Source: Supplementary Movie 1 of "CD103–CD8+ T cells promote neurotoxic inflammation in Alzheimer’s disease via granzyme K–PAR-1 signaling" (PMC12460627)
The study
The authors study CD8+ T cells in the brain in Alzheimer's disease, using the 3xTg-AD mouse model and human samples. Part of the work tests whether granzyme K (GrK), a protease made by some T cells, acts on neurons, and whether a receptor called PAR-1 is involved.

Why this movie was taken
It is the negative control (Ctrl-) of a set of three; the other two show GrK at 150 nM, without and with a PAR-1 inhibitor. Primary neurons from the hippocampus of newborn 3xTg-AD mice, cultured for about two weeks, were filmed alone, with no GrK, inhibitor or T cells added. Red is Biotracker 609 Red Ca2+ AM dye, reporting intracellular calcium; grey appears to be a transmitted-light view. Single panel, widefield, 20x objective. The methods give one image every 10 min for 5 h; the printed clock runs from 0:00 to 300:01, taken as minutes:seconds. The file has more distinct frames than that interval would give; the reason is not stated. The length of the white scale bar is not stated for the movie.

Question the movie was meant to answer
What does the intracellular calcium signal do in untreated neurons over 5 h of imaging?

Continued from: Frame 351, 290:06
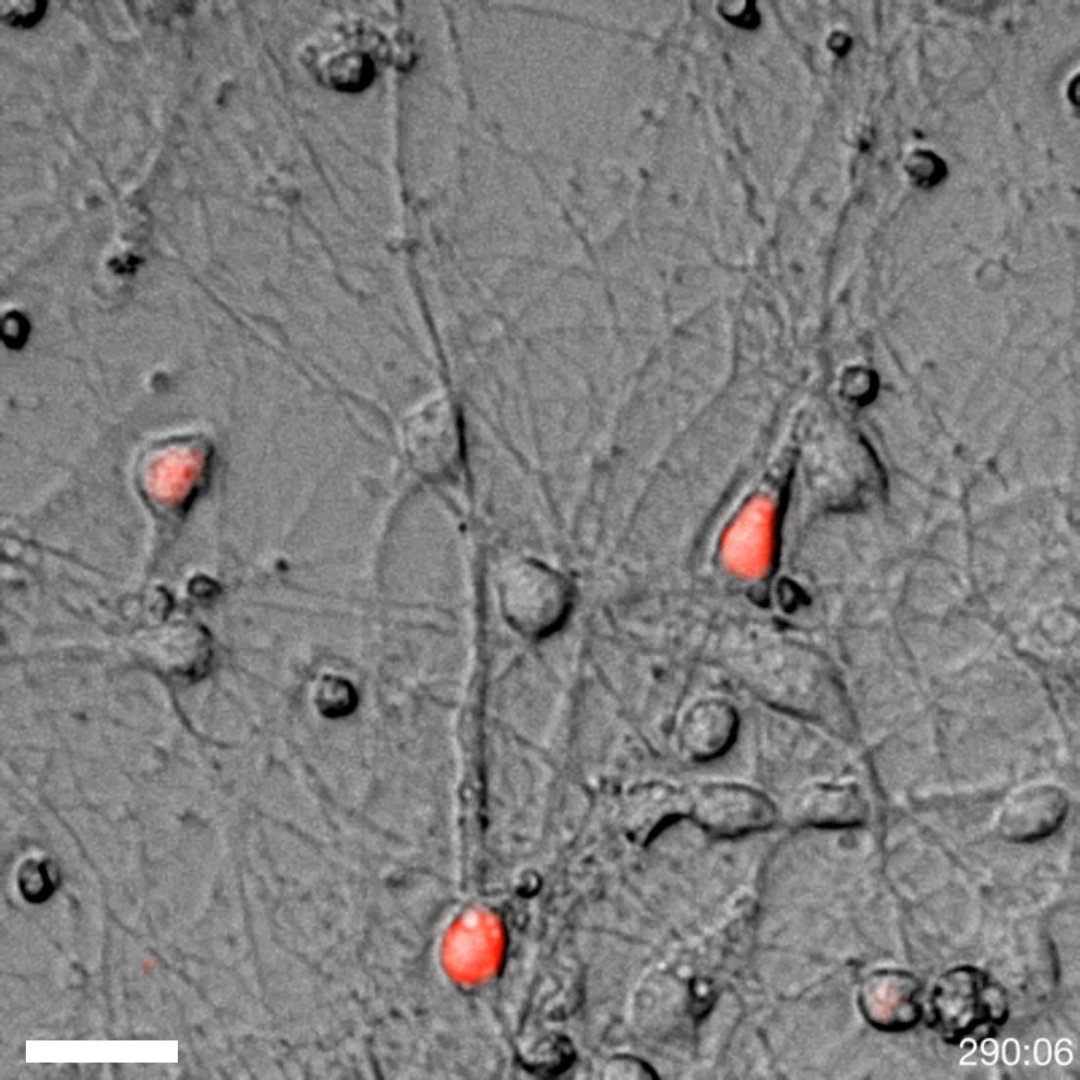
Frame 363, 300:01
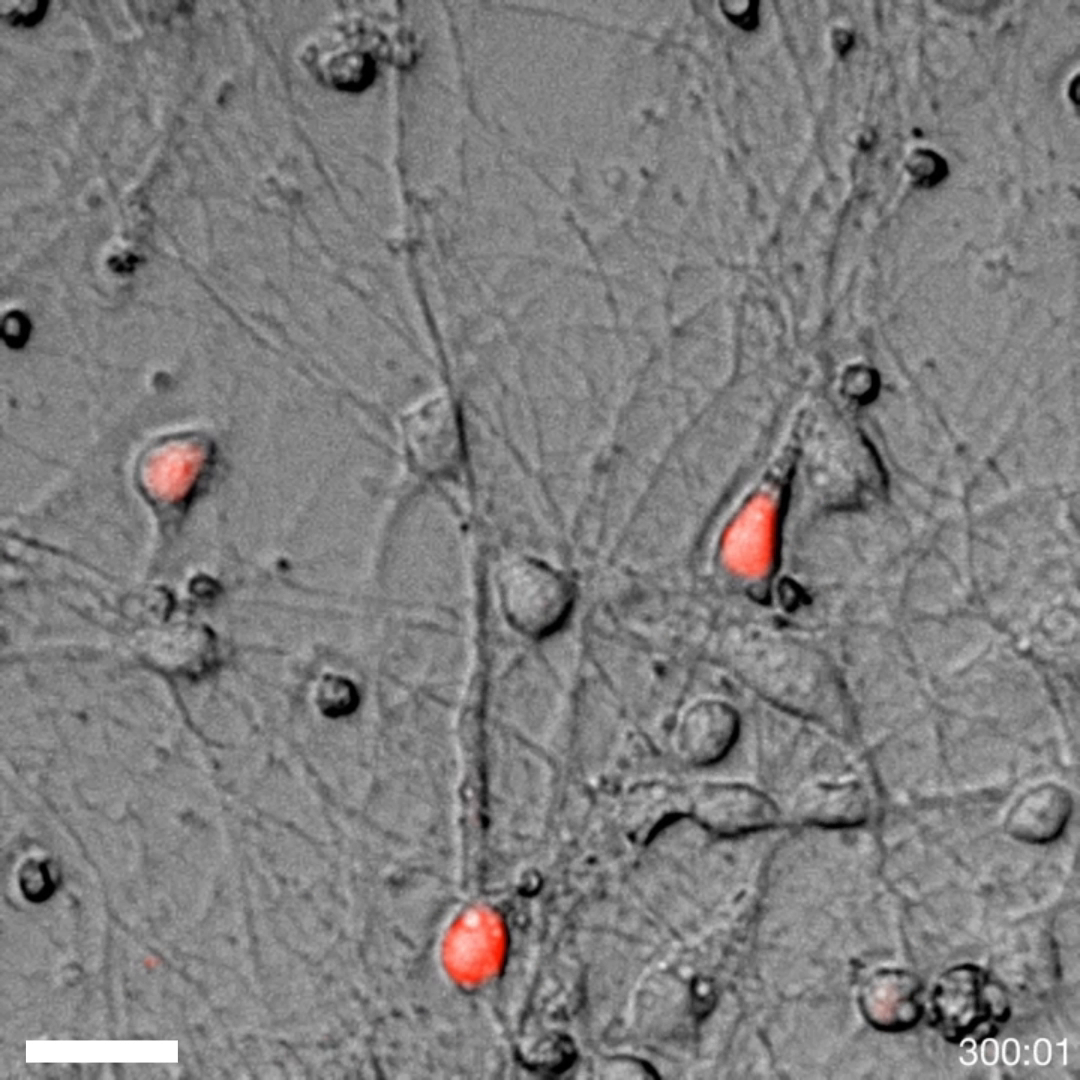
The four cells keep their raised calcium signal, and the film ends with a minority of neurons loaded and most still below threshold. In the single new sampling, at 300 min, the wedge-shaped cell, the lower soma and the pear-shaped soma gain only about 4 to 5%, as a new balance of entry and clearance or a nearly saturated display would allow, and the faint lower-right soma dims by about a third. None swells or blebs.

A short stretch of the thick vertical neurite above the lower soma now carries a faint Biotracker trace that was absent before. It could be calcium or dye reaching a neurite of the loaded cell, where small granules had gathered. The large round soma beside that neurite also shows a few barely tinted points, too weak to count as a fifth cell.

The right-edge soma turns from a tilted oval into a rounder, slightly angular body, its process still attached. Pieces of the thin strand between the granular soma and the vertical neurite are visible again, which weakens the idea that it had broken for good.

Over 5 h, then, these untreated neurons mostly kept calcium low, but a few rose without GrK from about 160 min onward. Slow failure of calcium balance under culture or light stress is plausible; dye accumulation is not excluded. GrK effects must be judged against this late, patchy background.

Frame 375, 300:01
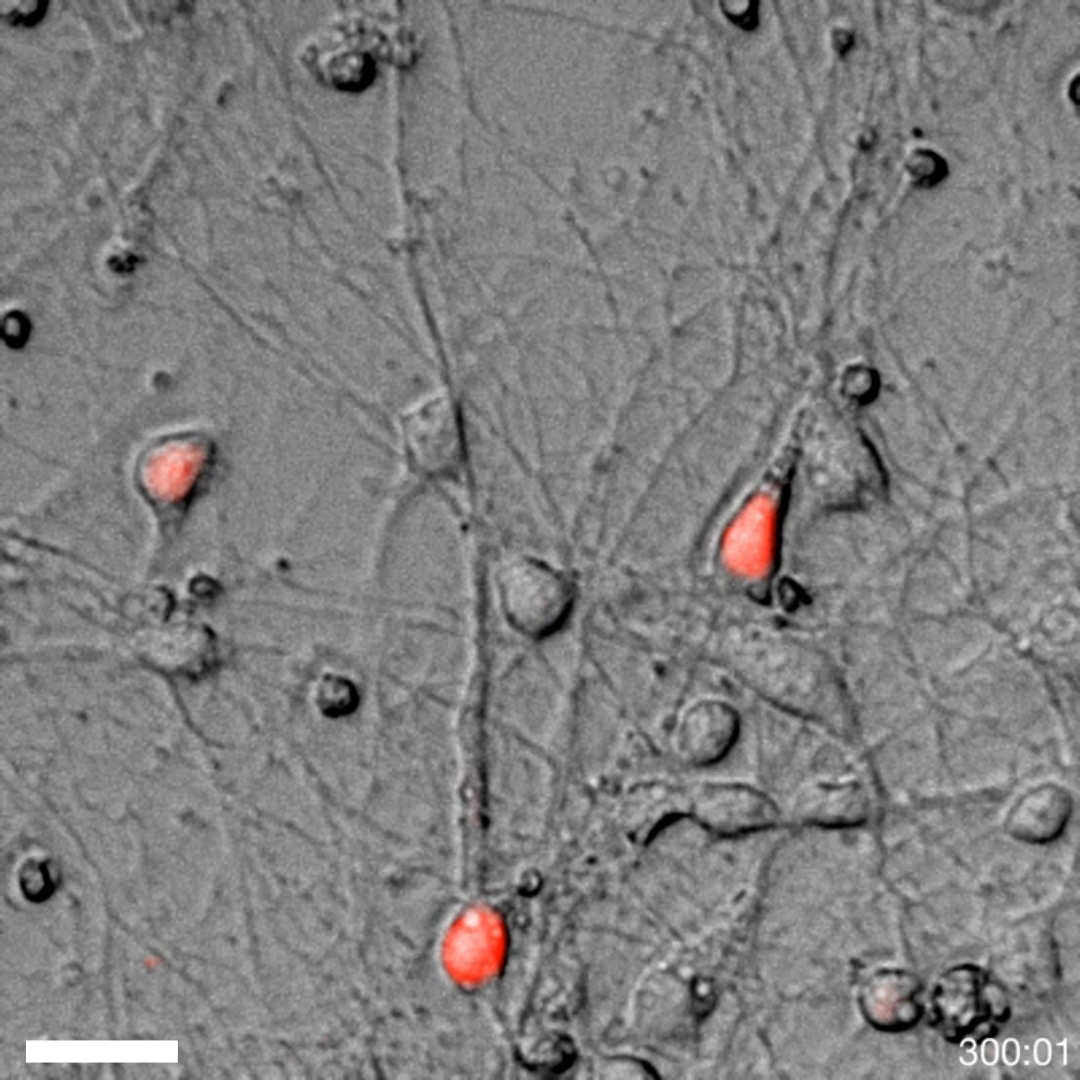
The neurons show no new behaviour here: the clock stays at 300:01 and every soma, process and Biotracker patch keeps its shape and level, so this is the last sampling held on screen. It therefore cannot show whether calcium in the four loaded cells has truly levelled off, and it adds no independent support for the faint traces in the thick vertical neurite and in the large round soma beside it, which rest on very weak signal.

The endpoint otherwise stands: most untreated neurons stay below threshold, and the somata of the loaded ones remain intact without visible swelling or blebbing. Their raised signal has not led to visible death of these cells within the film, though one thick process above the central cluster has already come apart, and slower injury could follow later.

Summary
Neurons keep cytosolic calcium low by balancing entry and store release against pumping, exchange and organelle uptake. These cultured 3xTg-AD hippocampal neurons showed no Biotracker signal above the display threshold for about 150 min. The wedge-shaped cell then became faintly detectable near 160 min, the lower soma near 191 min, the pear-shaped soma near 202 min and the lower-right soma near 250 min. Signal built over successive samplings and kept rising after 250 min even in the two brightest cells, slowing only in the last two samplings. The separated positions and staggered onsets suggest that each cell loses calcium balance individually, perhaps under culture or light stress, although gradual dye accumulation could look the same. None of the four visibly swelled, blebbed or broke up. Many somata and the flat cell rounded, stretched and shifted, often reversibly, probably through actomyosin and process tension. One change was not reversed: the thick process above the central cluster came apart from its cluster end upward between about 110 and 190 min. The thick vertical neurite stayed continuous.

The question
The movie answers this partly. In most cells the calcium signal stays below the display threshold for 5 h, but four somata rise late without GrK. The frames at 0:00, 79:41 and 150:39 show none; 240:18 shows three loaded somata, and 300:01 shows four, the last faint. The control is therefore quiet early but not entirely flat. In the companion movies, signal covers about ten times more area at the end with GrK, and is already widespread by 150 min; with GrK plus the PAR-1 inhibitor it covers about twice the control area. Those fields hold other cells and may be scaled differently, so this is a rough comparison. The dye is not ratiometric, so calcium concentration and dye accumulation cannot be separated. Sampling about every ten minutes misses brief transients, and the threshold may hide modest levels or compress bright ones. One field without cell markers cannot give a reliable responder fraction or establish each cell's identity.

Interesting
First, scattered cells gain signal late while close neighbours stay dark. They may have weaker clearance, or retain more dye. I am confident of the pattern, but not of its cause. Wild-type cultures, reduced light exposure, a ratiometric sensor and a calcium-insensitive dye would separate these explanations.

Second, structural change precedes the signal in at least two of the loaded cells. The process above the cluster turns granular where the wedge-shaped cell tapers, about 40 min before that cell's signal, and the lower soma rounds up and gains a firm outline, with granules in its neurite, within the first hour. Early neurite or adhesion stress might weaken calcium control. I am confident of the changes, but not of a link: a neighbouring lower soma also thickened without gaining signal, and many dark somata reshape reversibly. Faster imaging with single-cell membrane labels and a calcium sensor, plus local cutting of one process, would test it.

Third, the granular soma's thin rightward process ends in a bulb at 270 min that is gone by 280 min while the soma rounds. This could be rupture and retraction under tension, but the process had faded and returned before, and pieces are visible again by 300 min. My confidence is low; faster imaging of membrane-labelled cells at several focal planes would test it.

